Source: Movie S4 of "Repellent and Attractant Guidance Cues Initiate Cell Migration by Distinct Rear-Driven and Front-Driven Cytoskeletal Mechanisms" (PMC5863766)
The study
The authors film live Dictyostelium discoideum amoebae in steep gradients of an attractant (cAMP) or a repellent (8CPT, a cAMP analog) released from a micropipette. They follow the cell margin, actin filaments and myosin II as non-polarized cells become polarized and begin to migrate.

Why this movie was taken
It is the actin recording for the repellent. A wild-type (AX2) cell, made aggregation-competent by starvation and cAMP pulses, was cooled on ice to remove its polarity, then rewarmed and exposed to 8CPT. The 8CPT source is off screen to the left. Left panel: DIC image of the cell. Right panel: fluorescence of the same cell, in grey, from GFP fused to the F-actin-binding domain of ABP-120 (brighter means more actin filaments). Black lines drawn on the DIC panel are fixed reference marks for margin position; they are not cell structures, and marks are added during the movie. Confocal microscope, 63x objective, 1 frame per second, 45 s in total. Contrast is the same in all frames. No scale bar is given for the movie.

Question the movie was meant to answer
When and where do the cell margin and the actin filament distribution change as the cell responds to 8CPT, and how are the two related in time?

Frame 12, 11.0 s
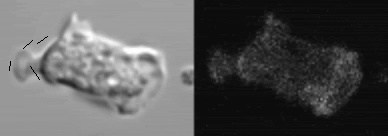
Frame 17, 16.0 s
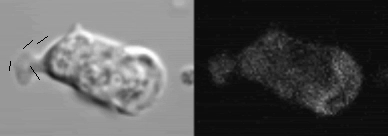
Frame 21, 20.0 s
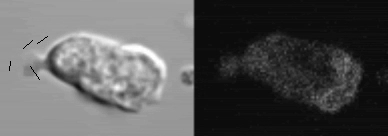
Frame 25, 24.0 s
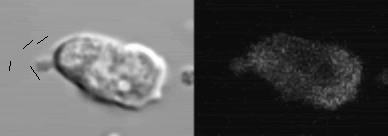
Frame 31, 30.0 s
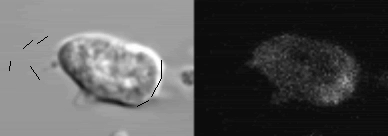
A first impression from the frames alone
The future front holds an F-actin crescent for over 15 s, and brightens further, without advancing. Seen: from about 14-16 s the reporter forms a crescent at the far end, and its lower half intensifies from about 28 s, yet the furthest margin does not move outward until about 32-34 s. The usual expectation is that strong leading-edge F-actin accompanies pseudopod extension. Inference: the meshwork may be assembled but unloaded or unproductive, held by membrane tension, undergoing retrograde flow, or being cortical or bundled actin. The signal does not separate these. A thicker rounded end could also add signal.

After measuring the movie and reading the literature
Repelled amoeba's actin band sits behind waiting edge
In one filmed amoeba moving away from a repellent, the future front stays rich in actin while its sharp edge waits or shrinks back, but this actin was already there in old protrusions, and the final brightening leads edge advance by only a few seconds, much as the authors report.

This rests on one cell, the only 8CPT actin recording released, so repetition and cause cannot be tested. No volume, turnover, tension or flow data exist.

The first reader saw an F-actin crescent at the end facing away from the repellent that lasted over 15 s and brightened while the edge did not move. If a complete leading-edge meshwork were built but failing to push, that would matter.

The enrichment is real. Front-to-rest signal is 1.47 at 15-20 s, 1.63 at 21-27 s and 1.81 at 30-33 s, while the rest of the cell is nearly constant. But it is not new at 14-16 s: the same end holds actin-rich protrusions from the first frame, ratio 1.3-1.4. As these round up, the signal at 15-20 s resolves into two bands, one 6-10 px and one 18-22 px behind the edge, with a gap between; the gap fills by 21-27 s. Meanwhile the upper edge retracts until 16 s, and the lower edge bulges then retracts until about 30 s. I read this mainly as a lamella being absorbed with the cell body moving in. Against that, integrated front signal rises about 13-15% and the rim is slightly brighter than before, so some new actin is likely, and a stalled meshwork is not excluded.

A second phase follows a dip at 26-28 s. Front-zone signal climbs from 60 to 81 by 33 s. Fits put the actin rise about 5 s ahead of sharp-edge advance at two mask thresholds (8 of 8 fits), but near zero or negative at the loosest mask (4 of 4), which includes faint signal outside the edge. The cAMP cell gives 2.5-3 s in 9 of 9. The paper's 16 8CPT cells average 3.4 s and range from 0 to 13 s, so this cell is ordinary.

The reader's own refuting test is partly met: from 24-25 s a faint structure appears in DIC beyond the sharp edge, with weak fluorescence, where the front later spreads. It is probably out-of-focus cell protrusion; a nearby particle leaves doubt.

The paper reports the main sequence for this cell. Its legend describes accumulation from 20-30 s, encroachment from behind, and delayed protrusion. Its kymograph plots, without comment, an early inner patch and then the later burst. Figures 1 and 4 add the stationary front and cell-bulk encroachment in other 8CPT cells.

Left as new is a description of two merging bands in one cell. A macropinocytic cup could look similar and was not excluded.

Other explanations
1. Assembled but unproductive leading-edge meshwork (tension, unloaded filaments, retrograde flow). For: the rim 6-10 px behind the mask edge stays at 55-58 grey levels through 15-29 s without sharp-edge advance. Against: rim only slightly above its 3-9 s level (52); parts of the margin retract; a faint projection may already extend from 24 s. Force and flow untested. 0.15.
2. Thickness or volume alone. For: the end rounds up, total signal falls with area, no volume marker. Against: the thick body stays near 31 while the front mean reaches 55-62. Likely contributes in phase (a). 0.1 as sole cause.
3. Macropinocytic or ruffle-like cup. For: ring-like look at 14-20 s and a bright vesicle-like spot in DIC at about 23-29 s. Against: one plane, no PIP3 or membrane marker, closure not seen. 0.1.
4. Noise, splice, drift or display. Against: no repeated frames or jumps; trends span many frames and thresholds. 0.02.

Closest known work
PMC5863766 (opened; source, nearest): same cell, same delayed front actin before delayed protrusion. Left over: the two-band geometry and its merging, and the enrichment already present at the start.
PMC7614961 (opened, passages): F-actin scaffold of Dictyostelium macropinocytic cups, with F-actin intensifying about 20 s before closure; similar ring-like look, but needs 3D and PIP3 data absent here.
PMC7725310 (opened, passages): Dictyostelium pseudopod start and stop kinetics; no static actin crescent in the passages read.
PMC3199247 (opened, passages): expanding and retracting actin waves after actin depolymerization; different cue and geometry.
PMC4900667 (opened, passages): neutrophil membrane tension limits actin assembly and polymerization can stall where the edge neither protrudes nor retracts; relevant to rival 1, not tested here.
PMC5154761 (abstract only): actin rings in cups.

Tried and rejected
Bleaching or gain change (rest of cell near constant); splice or repeated frames; one continuous, steadily brightening crescent (dip at 26-28 s and two bands); my own earlier statement that the rim is weak (a depth profile shows 55-58 grey levels at 6-10 px; the low 7-px value is mostly edge fall-off); my earlier 2-5 s lead by eye (fits give 5-5.5 s, or about 0 with the loosest mask); an inner band moving steadily outward (mid-sector peak drifts 20 to 16 px, i.e. inward, to 18 s); blur from the bright front as the sole source of signal beyond the edge (DIC structure appears while the front is no brighter), though particle glow or debris is not excluded.

